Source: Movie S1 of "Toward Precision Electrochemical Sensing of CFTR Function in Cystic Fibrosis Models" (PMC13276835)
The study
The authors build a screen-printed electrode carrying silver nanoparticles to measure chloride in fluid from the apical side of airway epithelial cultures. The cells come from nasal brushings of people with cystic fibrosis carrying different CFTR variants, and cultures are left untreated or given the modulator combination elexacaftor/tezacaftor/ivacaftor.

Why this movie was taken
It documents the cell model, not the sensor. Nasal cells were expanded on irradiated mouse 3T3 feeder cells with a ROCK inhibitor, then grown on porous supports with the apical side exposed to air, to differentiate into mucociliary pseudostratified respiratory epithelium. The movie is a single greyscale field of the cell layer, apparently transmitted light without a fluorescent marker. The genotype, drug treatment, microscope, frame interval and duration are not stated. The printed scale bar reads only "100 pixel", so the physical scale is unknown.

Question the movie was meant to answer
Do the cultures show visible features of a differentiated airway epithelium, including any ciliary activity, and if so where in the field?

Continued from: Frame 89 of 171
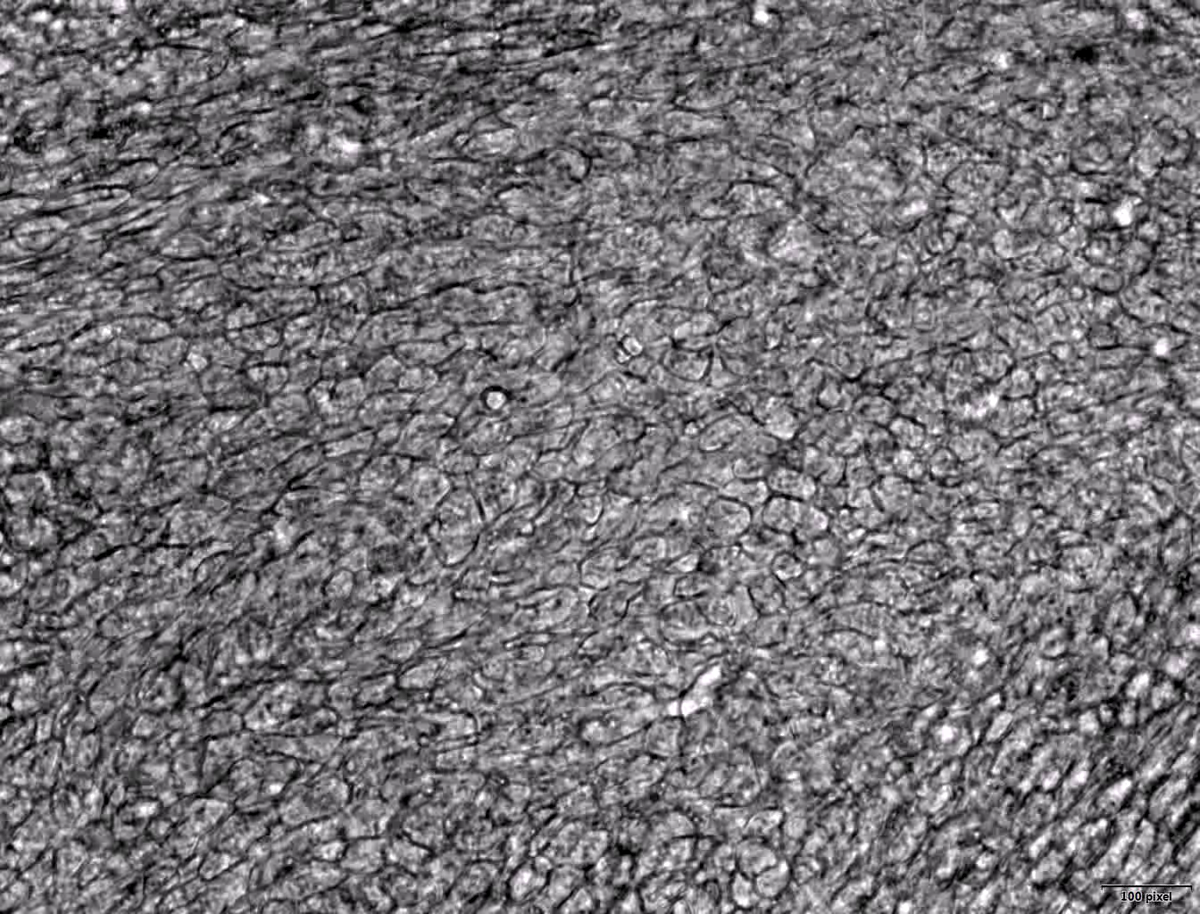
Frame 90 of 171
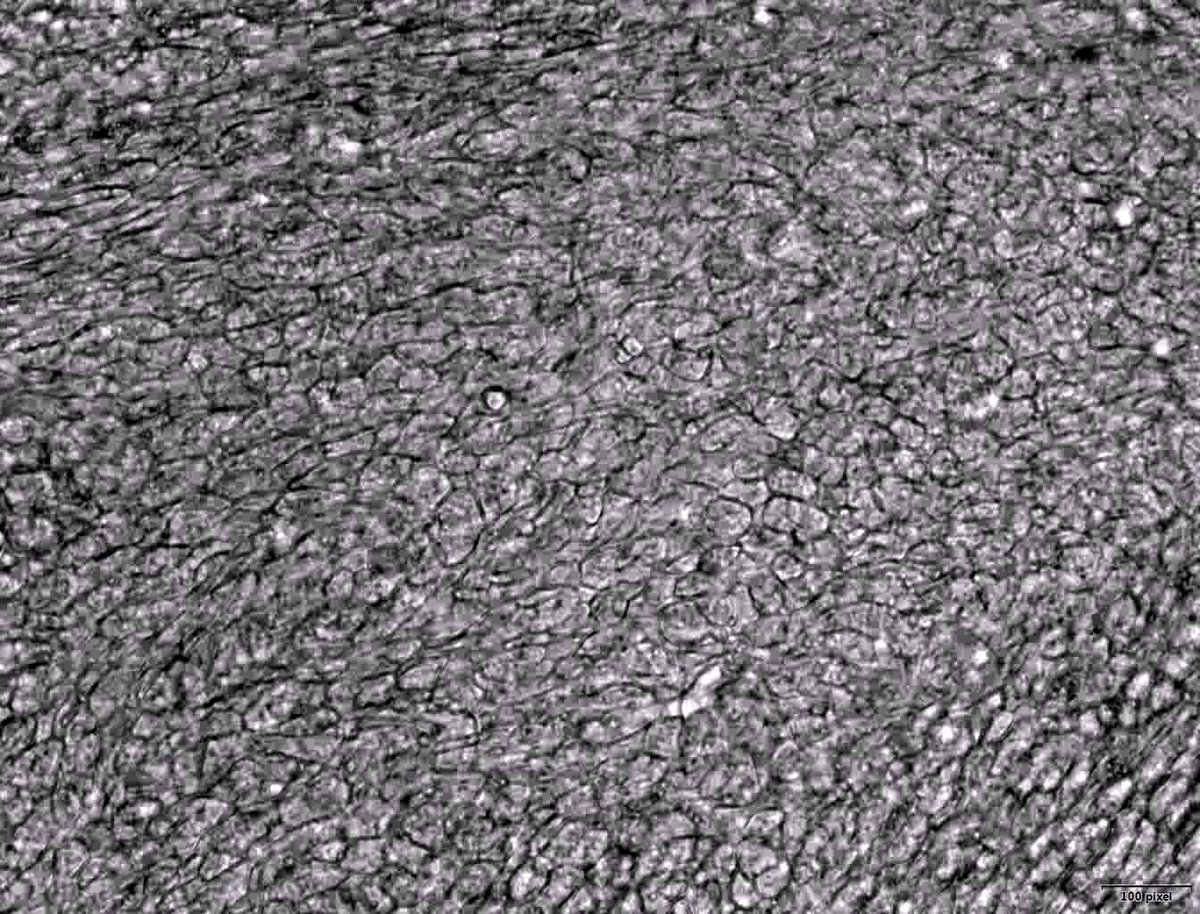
The sheet shows no rearrangement over this single step. The paired rounded cells in the cobblestone patch, the elongated cells around them and the bright elongated body keep their borders and positions, so no cell slides, swells or leaves, and no surface flow appears.

Texture inside cells breaks into square blocks that cut across borders in compact and elongated cells alike. Cilia are confined to individual apical surfaces and could not produce that pattern, so most of this change is the video being re-encoded, as at frames 50 and 70. The sites seen beating earlier change only modestly more than the rest, most clearly one beside a dark cell border beyond the cobblestone patch. That fits continued beating but would not establish it alone. The comb-like striations look fainter because of the redraw, and their fading should not be read as a stroke.

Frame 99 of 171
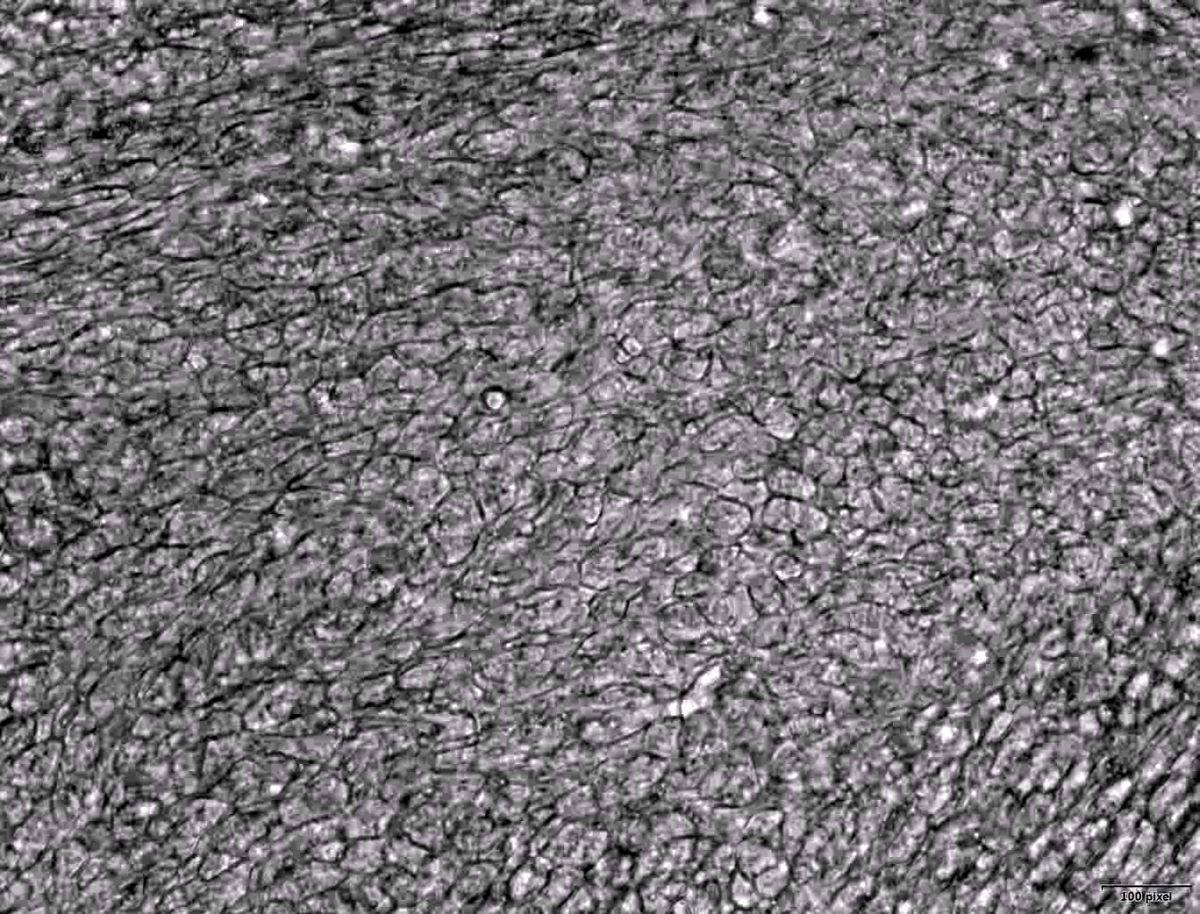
Cilia are very probably beating between the compact cells and the bright corner cells as well as elsewhere. Two patches there brighten and fade over fixed borders, one peaking near frame 96 after its previous peak near 86, and an elongated cell on the far side of the ring-like body peaks near 94 and 98. This stretch contains no abrupt redraw of the picture, so the local flicker cannot be blamed on one.

The small bright bodies in this zone neither drift nor visibly wobble although cells near them beat. Debris lying freely on strong, coordinated cilia would be expected to rock or move, so these bodies are probably embedded, attached or beyond the reach of the tufts, or the strokes are weak.

Beating shows that motors and axonemes work in these cells. It does not report CFTR: freshly wetted CF cultures can beat as fast as non-CF ones, and slow later as their surface liquid thins [PMC2705187].

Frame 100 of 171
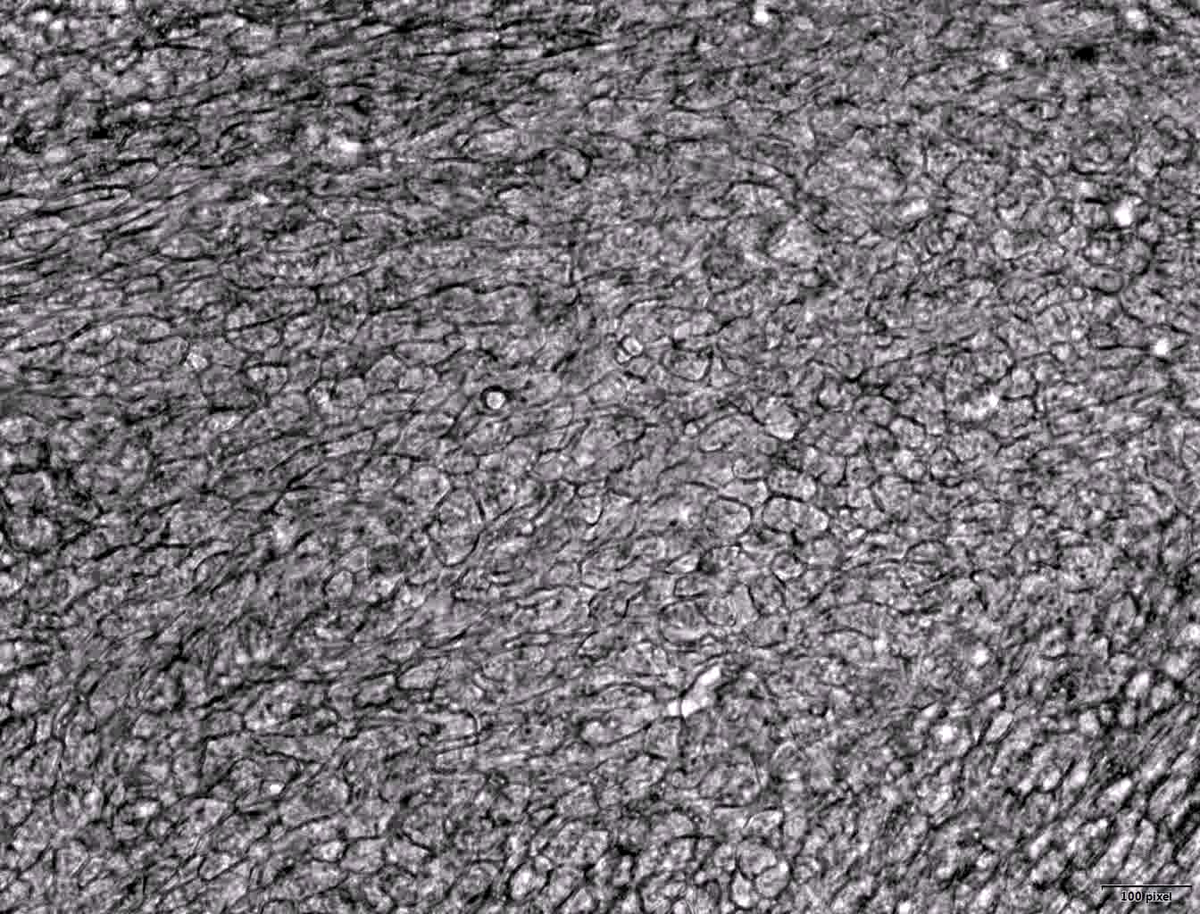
The epithelium keeps its architecture over this single step. The paired rounded cells, their cobblestone neighbours and the bright elongated body retain their borders and positions, so no cell slides, swells or leaves the sheet, and no surface transport appears.

Granular detail returns inside compact and elongated cells at once, so most of the change is another redraw of the whole image rather than every cell type starting to move. Within it, established beating sites still change more than their surroundings, notably the compact cell below the ring-like body and one beyond the cobblestone patch, each about twice as much as typical tissue. Because the picture is rebuilt at such a step, a cell that looks different afterwards is less likely to be carried-over texture, which favours cilia in a new position.

The comb-like striations are overlain by irregular grain, so this frame is a poor one for judging whether they are a real structure.

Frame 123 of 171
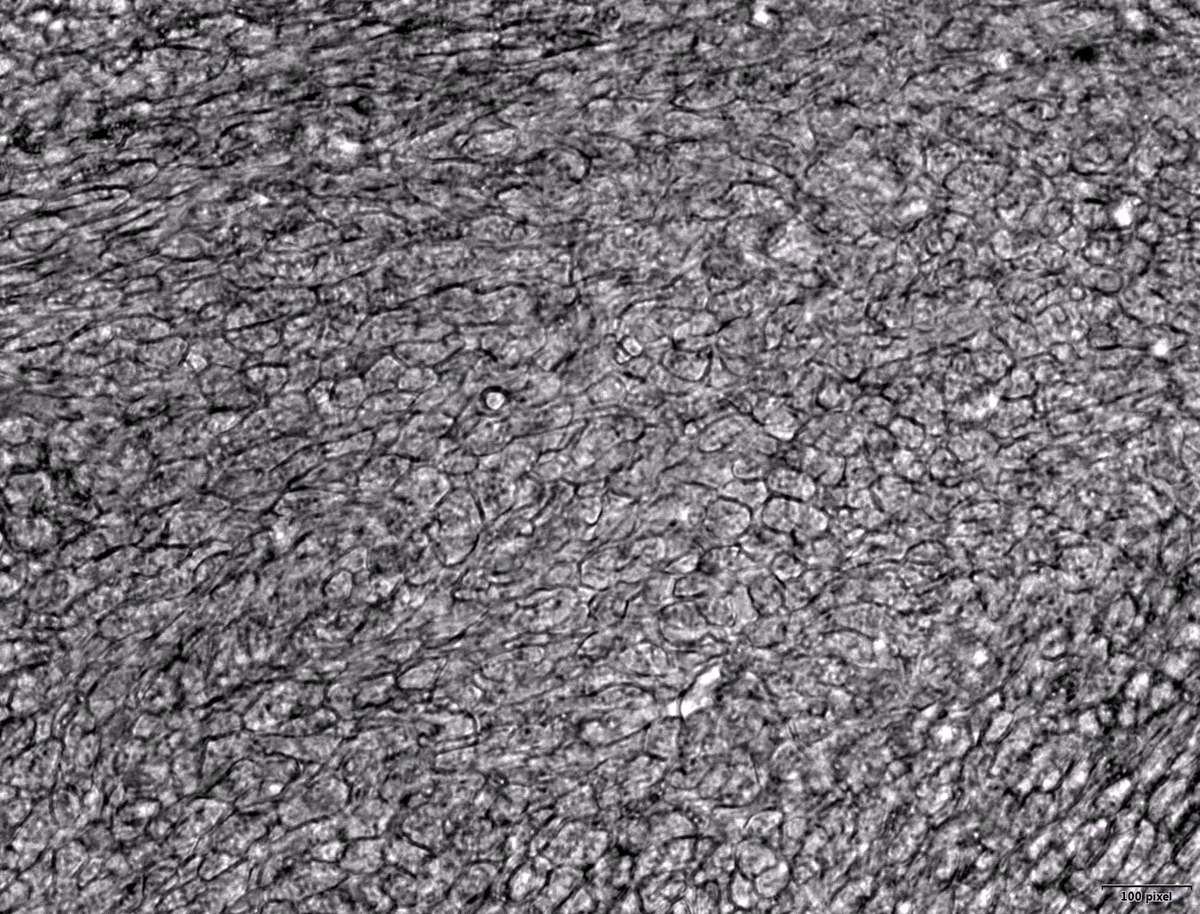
Multiciliated cells beat steadily through this longer interval. The compact cell below the ring-like body peaks near frames 103, 109, 115 and 122, close to its earlier six-frame rhythm, while the patch between the cobblestone and corner cells peaks near 106 and 115. A rhythm that keeps to one cell through the refreshes of the picture supports sustained, motor-driven beating rather than noise.

The paired rounded cells stay as quiet as ordinary background, although their outlines are sharp. They may be secretory, immature or simply seen at a level below any cilia; stillness cannot tell these apart. Cell borders and contacts hold, and the bright bodies do not drift or rock.

The comb-like striations on the curved border can be made out again in fixed positions, so they could be a real structure such as surface folds. Faint flicker lies between them, making that cell a possible, but weak, site of cilia.

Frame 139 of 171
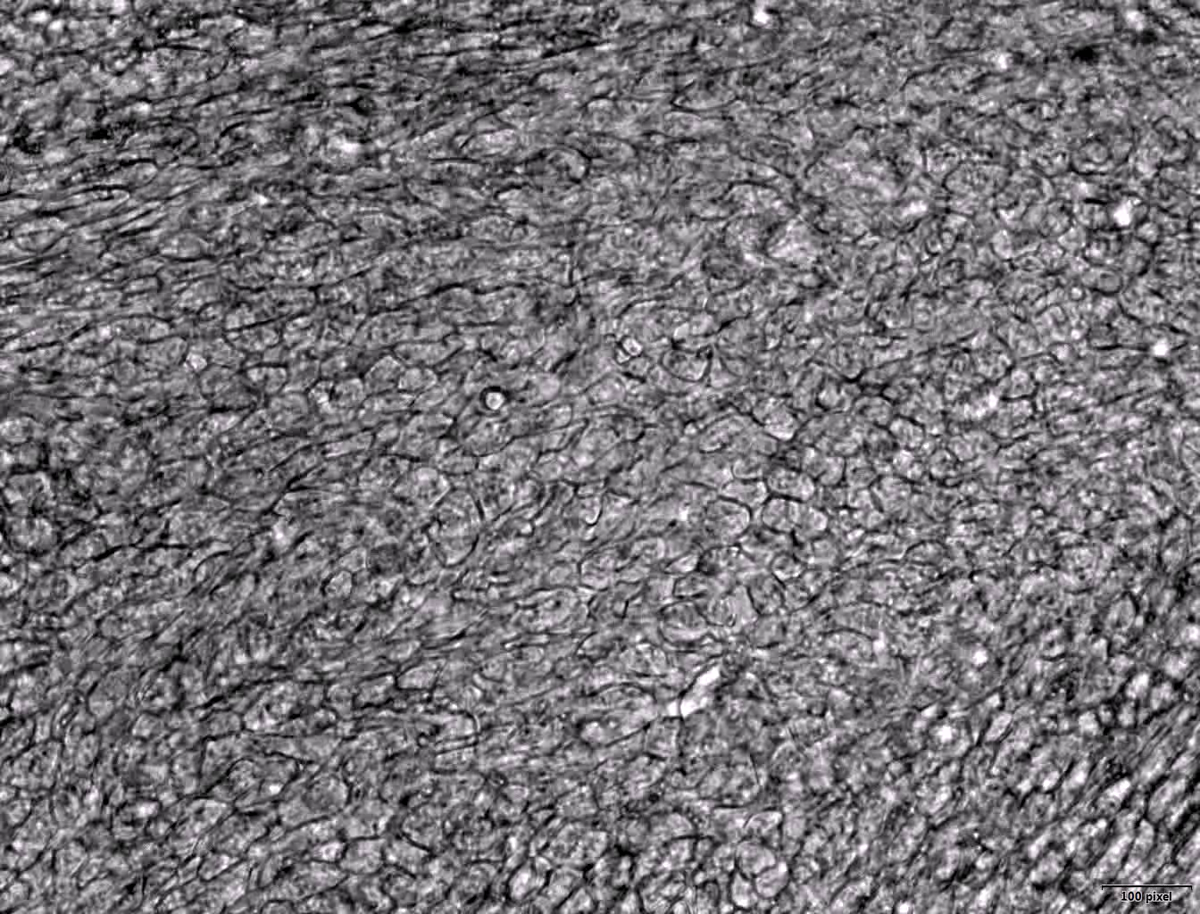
The beating cells carry on in place, and the sheet between them does not move. The compact cell below the ring-like body peaks near frames 127, 133 and 139, and the slower patch between the cobblestone and corner cells near 127 and 139. Flicker continues among elongated cells too, so ciliated cells are not confined to the cobblestone shape. This weakens the idea that elongated regions are wholly less differentiated.

Fine grain softens across compact and elongated regions between refreshes. That loss runs one way and is shared, unlike flicker that returns to a steady average in single cells, so the two can be told apart. It can still hide weak beating.

The paired rounded cells, their neighbours and the corner cells keep their contacts, and the bright bodies neither drift nor rock. The striations blur with the surrounding grain, leaving their identity open.

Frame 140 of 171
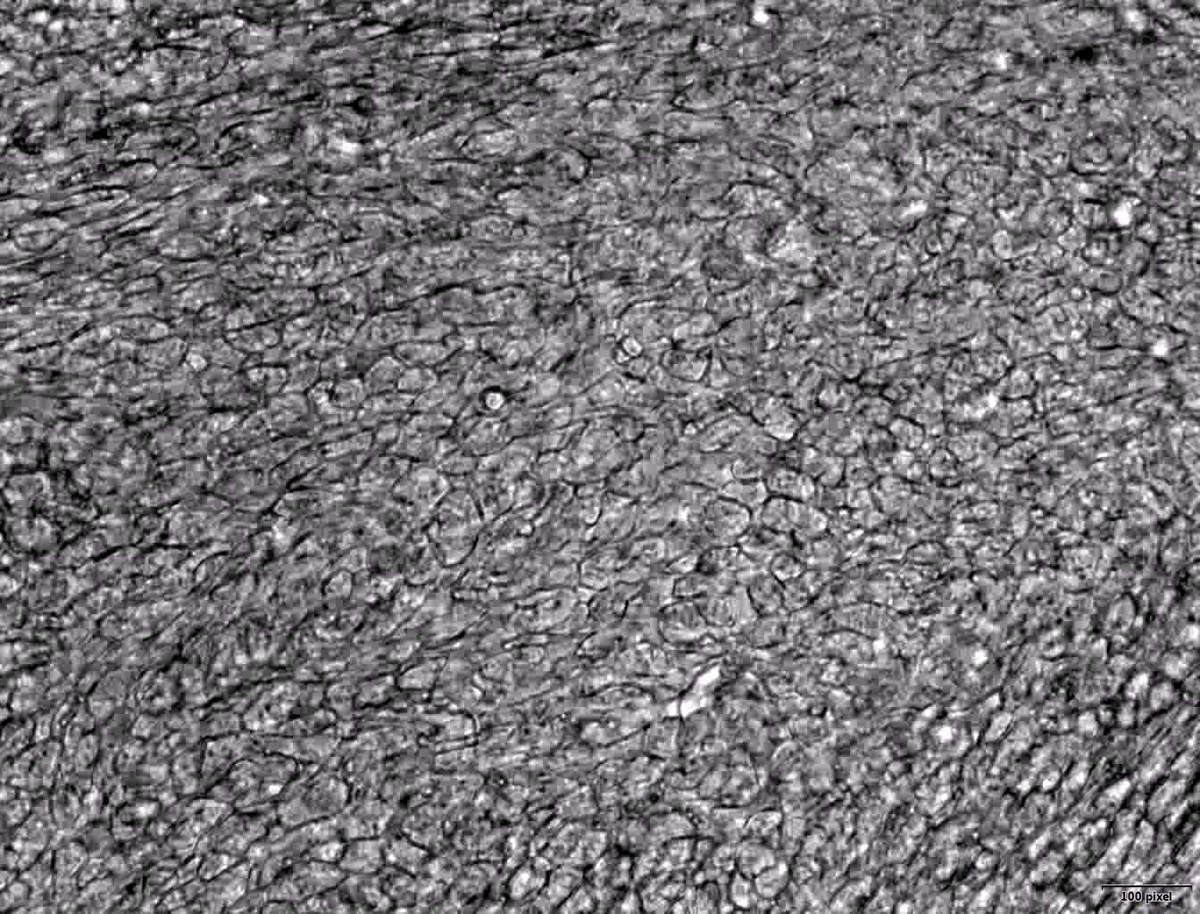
The sheet shows no rearrangement over this single step: elongated cells, compact cells and the ring-like body keep their borders, contacts and positions, and nothing is carried along the surface. Grain inside cells breaks into square blocks that cut across borders, as at frames 50, 70, 90 and 100, so the bulk of the change is the video being re-encoded at multiples of ten frames.

The beating sites stand out from it nonetheless. The patch between the cobblestone and corner cells changes nearly three times as much as typical tissue, and the compact cell below the ring-like body and the elongated cell beyond it about two and a half times. Their rhythms are about ten, six and five frames. A rhythm that matches the ten-frame re-encoding deserves caution, but the faster ones do not keep step with a single redraw in each ten frames and are better explained by cilia.

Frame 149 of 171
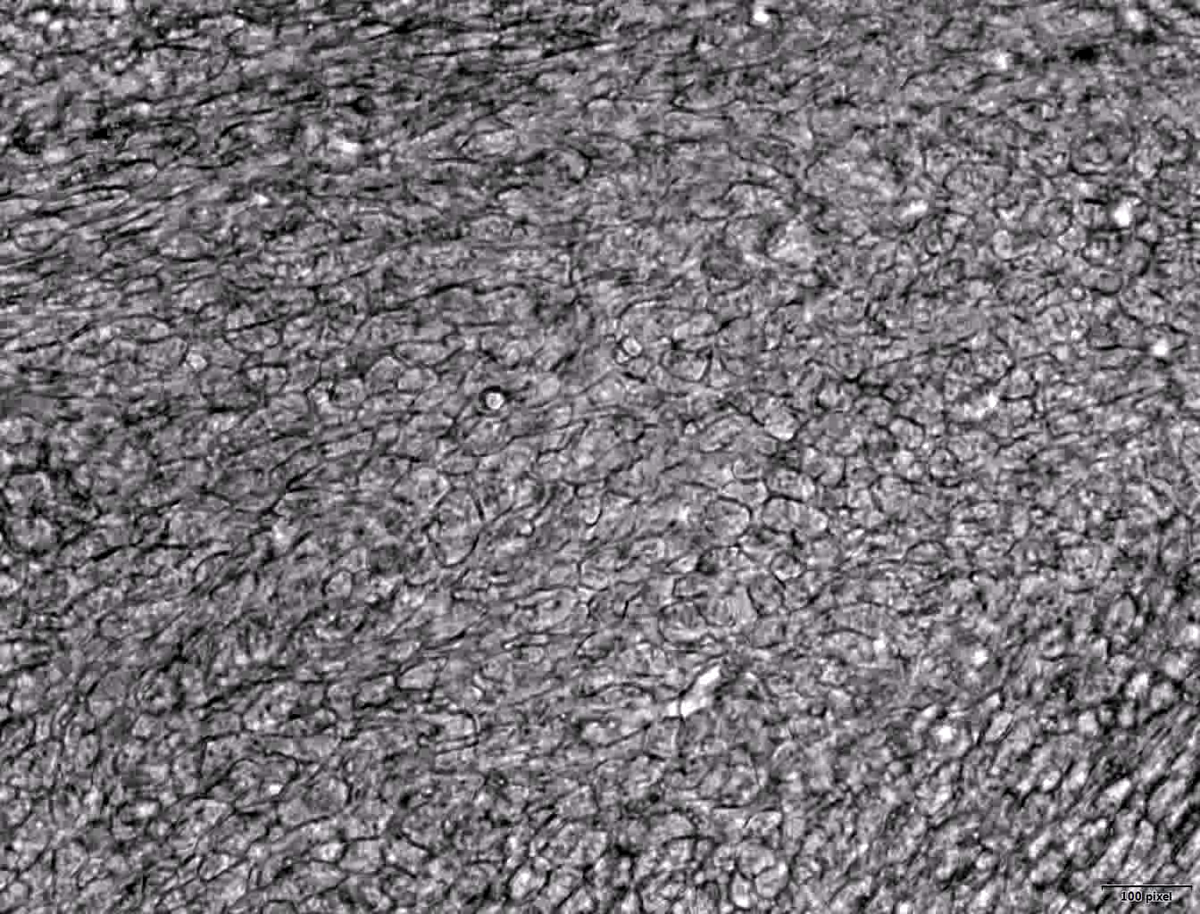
Ciliary beating continues over this interval, which contains no abrupt redraw. The elongated cell on the far side of the ring-like body peaks near frame 147, the compact cell below that body near 146, and the patch beside the bright elongated body near 143 and 146. The slower patch between the cobblestone and corner cells dims and brightens again by 149. Their separate timing fits cells that beat independently.

Compact cells, elongated cells and the obliquely aligned corner cells keep their borders, and the bright bodies neither drift nor rock. The comb-like striations persist without a visible stroke.

Cells that look quiet may be non-ciliated, but strokes can also be lost to focus or compression, so the beating sites are a minimum. Nasal cultures made by other laboratories vary widely, with motion detected over anything from almost none of the surface to most of it [PMC12193728], so patchiness here is not abnormal in itself.

